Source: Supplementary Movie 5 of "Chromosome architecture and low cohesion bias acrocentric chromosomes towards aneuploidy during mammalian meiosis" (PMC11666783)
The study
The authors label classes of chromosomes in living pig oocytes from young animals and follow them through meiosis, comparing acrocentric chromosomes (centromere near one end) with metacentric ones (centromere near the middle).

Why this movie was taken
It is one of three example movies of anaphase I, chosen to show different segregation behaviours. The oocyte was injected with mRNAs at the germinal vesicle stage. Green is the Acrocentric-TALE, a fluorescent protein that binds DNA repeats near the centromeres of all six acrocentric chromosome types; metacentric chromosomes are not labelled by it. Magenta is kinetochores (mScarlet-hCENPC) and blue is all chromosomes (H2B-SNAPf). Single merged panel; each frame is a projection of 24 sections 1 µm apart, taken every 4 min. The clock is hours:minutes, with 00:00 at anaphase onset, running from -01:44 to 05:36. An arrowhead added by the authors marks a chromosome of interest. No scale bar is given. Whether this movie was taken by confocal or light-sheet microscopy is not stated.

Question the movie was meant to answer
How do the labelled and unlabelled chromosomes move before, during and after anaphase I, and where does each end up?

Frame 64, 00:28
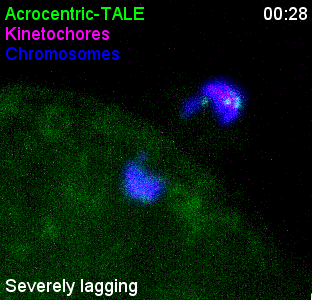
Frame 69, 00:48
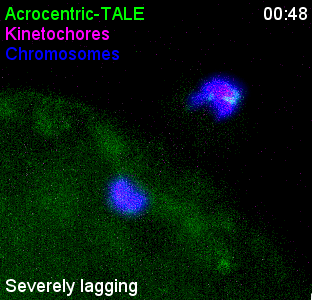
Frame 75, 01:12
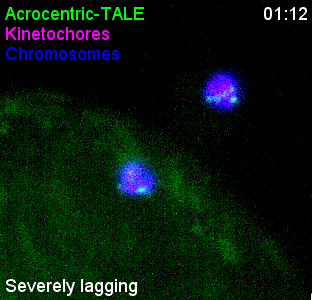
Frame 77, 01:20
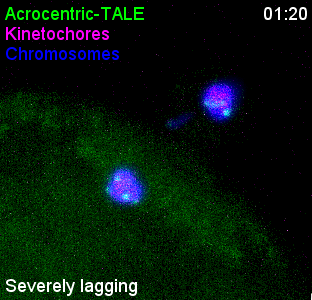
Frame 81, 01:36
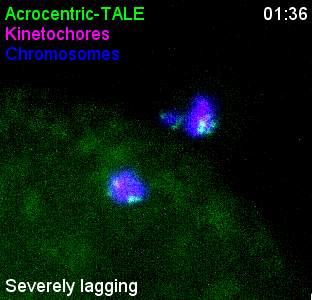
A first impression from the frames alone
Laggard carries TALE at both ends: possibly an undisjoined bivalent or split sisters. Seen: a bright TALE focus leads the laggard, and a weaker one is at its trailing tip at 00:24, with weak signal there again at 00:32-00:48. The stray body has TALE at both ends at 01:32-01:36, and the shoulder has two foci at 01:44. Established: a single acrocentric with its sisters joined should have TALE repeats near one end only. Two homologues still joined near their distal arm ends would have a centromere at each end, and so might a chromosome with separated sisters. Inference: a whole bivalent drawn into the polar body would fit about seven foci there (01:44) and about five in the egg (05:36), and the authors' statement that it missegregated. Against this, the trailing focus is weak, the counts overlap, six egg foci were visible at 04:12-04:28, and the two ends could belong to different chromosomes.

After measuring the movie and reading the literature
Lagging pig chromosome carries centromere marks at both ends
In one dividing pig egg cell, the chromosome left behind carried a centromere-region mark at each end, which could mean that a whole chromosome pair stayed joined and went into the discarded polar body, though the movie cannot prove this.

What cannot be tested comes first: the movie is a projection, so whether the two spots lie at one depth, and which chromosomes they mark, is unknown. Counting spots in the egg, the available test for a missing chromosome, cannot tell five from six.

A pig acrocentric has its centromere near one end. A single homologue should carry one TALE spot; an unseparated pair should carry one at each end. In this one oocyte the laggard carries two. The trailing spot is present in 7 of 7 frames from 00:24 to 00:48, against almost nothing comparable in dark background. Averaging gives two compact spots with an empty middle, and their spacing stays at 24-28 px. The cited start frame is a repeat of 00:20, when only a weak candidate is seen. In Movie 3, a normal acrocentric arm has a leading spot and an empty tail.

From 01:20 a stray body appears with a spot at its far tip in 5 of 5 frames, joined to the polar-body set by a TALE strand at 01:32, then absorbed as a shoulder with two spots. That it is the same chromosome is inferred.

The polar body shows seven spots at 01:40-01:48. At matched times the counter gives 6-8 here, 4-6 in Movie 4 and 3-5 in Movie 3. Against this, at other times it gives 7 in 3 of 70 Movie 3 polar-body frames and 7-8 in 18 of 60 Movie 4 egg frames. Seven spots therefore support an extra chromosome but do not prove one.

The best reading is an undisjoined bivalent drawn into the polar body, about 55%. Split sister centromeres, unbalanced predivision and entangled chromosomes stay open. The trailing spot is weaker than the leading one, and a chromatin tail returned to the egg at 00:20-00:28; both count against an intact pair.

The source paper already says, in the Fig. 2d legend, that severely lagging missegregations are pairs that end up together. It does not describe the two-ended laggard in what was read, and its stills skip the interval in which it shows. Severe lagging with homologue nondisjunction is reported in juvenile mouse oocytes, with excessive cohesion as the cause, and nondisjunction has been tracked live in aged mouse oocytes.

What is left as new is a descriptive detail in one oocyte: a laggard with a pericentromeric mark at each end. Why it stayed that way is untested. The original z-stack could settle the depth.

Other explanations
1) One homologue with split sister centromeres, chromatids still attached at the arms (20%). For: also gives two ends and seven spots; control eggs reach 7-8 foci, possibly from sister spots separating; the paper finds low pericentromeric cohesin in acrocentrics. Against: arm cohesion should go before centromere cohesion at anaphase I (established knowledge); the paper's class is pairs. Untested.
2) Unbalanced predivision: one homologue plus one chromatid of the other, the rest returning as the retracted tail (12%). For: a tail does retract and the trailing spot is weaker. Against: no TALE focus above 22 on the tail at frames 47. Untested.
3) Two different acrocentrics, entangled or overlapping in projection (12%). For: depth unknown. Against: steady spacing in 7 of 7 frames and two spots again later.
4) Noise, bleed-through or background (about 1%). Against: 7 of 7 frames, compact average, empty middle, empty control tail.

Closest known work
Nearest: PMC11666783 (source, opened). Same: severely lagging acrocentric pairs missegregate together. Left as new: the visible two-ended laggard in one oocyte.
PMC13192740 (opened, passages; 2026 preprint): juvenile mouse oocytes lag severely at anaphase I and show homologue nondisjunction, attributed to excessive cohesion; it cites high aneuploidy in juvenile pigs. Same kind of outcome; differs in species, and no centromere label by chromosome class in the passages read.
PMC4507009 (opened, passages): live kinetochore tracking in aged mouse oocytes, nondisjunction in 4 of 20 errors, predivision in 16. Same outcome class; most errors there follow bivalent separation.
PMC4755749 (opened, passages): human oocytes with split sister kinetochores and disintegrating bivalents; bears on rival 1.
PMC3083398 (not opened, abstract opening): porcine oocyte aneuploidy by CGH.

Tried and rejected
My earlier statement that control polar bodies never exceed six foci came from every third frame; full sampling found 7 in 3 of 70 Movie 3 frames, so it is withdrawn and only the matched-time comparison is kept. Egg count as a test for a missing chromosome: uninformative. Late polar-body counts up to 13: saturated plateaus. Blue-steered line profiles missed the trailing tip because the spots lie off the blue axis; replaced by maxima and aligned averaging. Kinetochore signal at the two ends: too weak. H2B content: 9.5% leans to a pair but is biased by saturation and chromosome size. Bleed-through excluded; repeated frames corrected for.

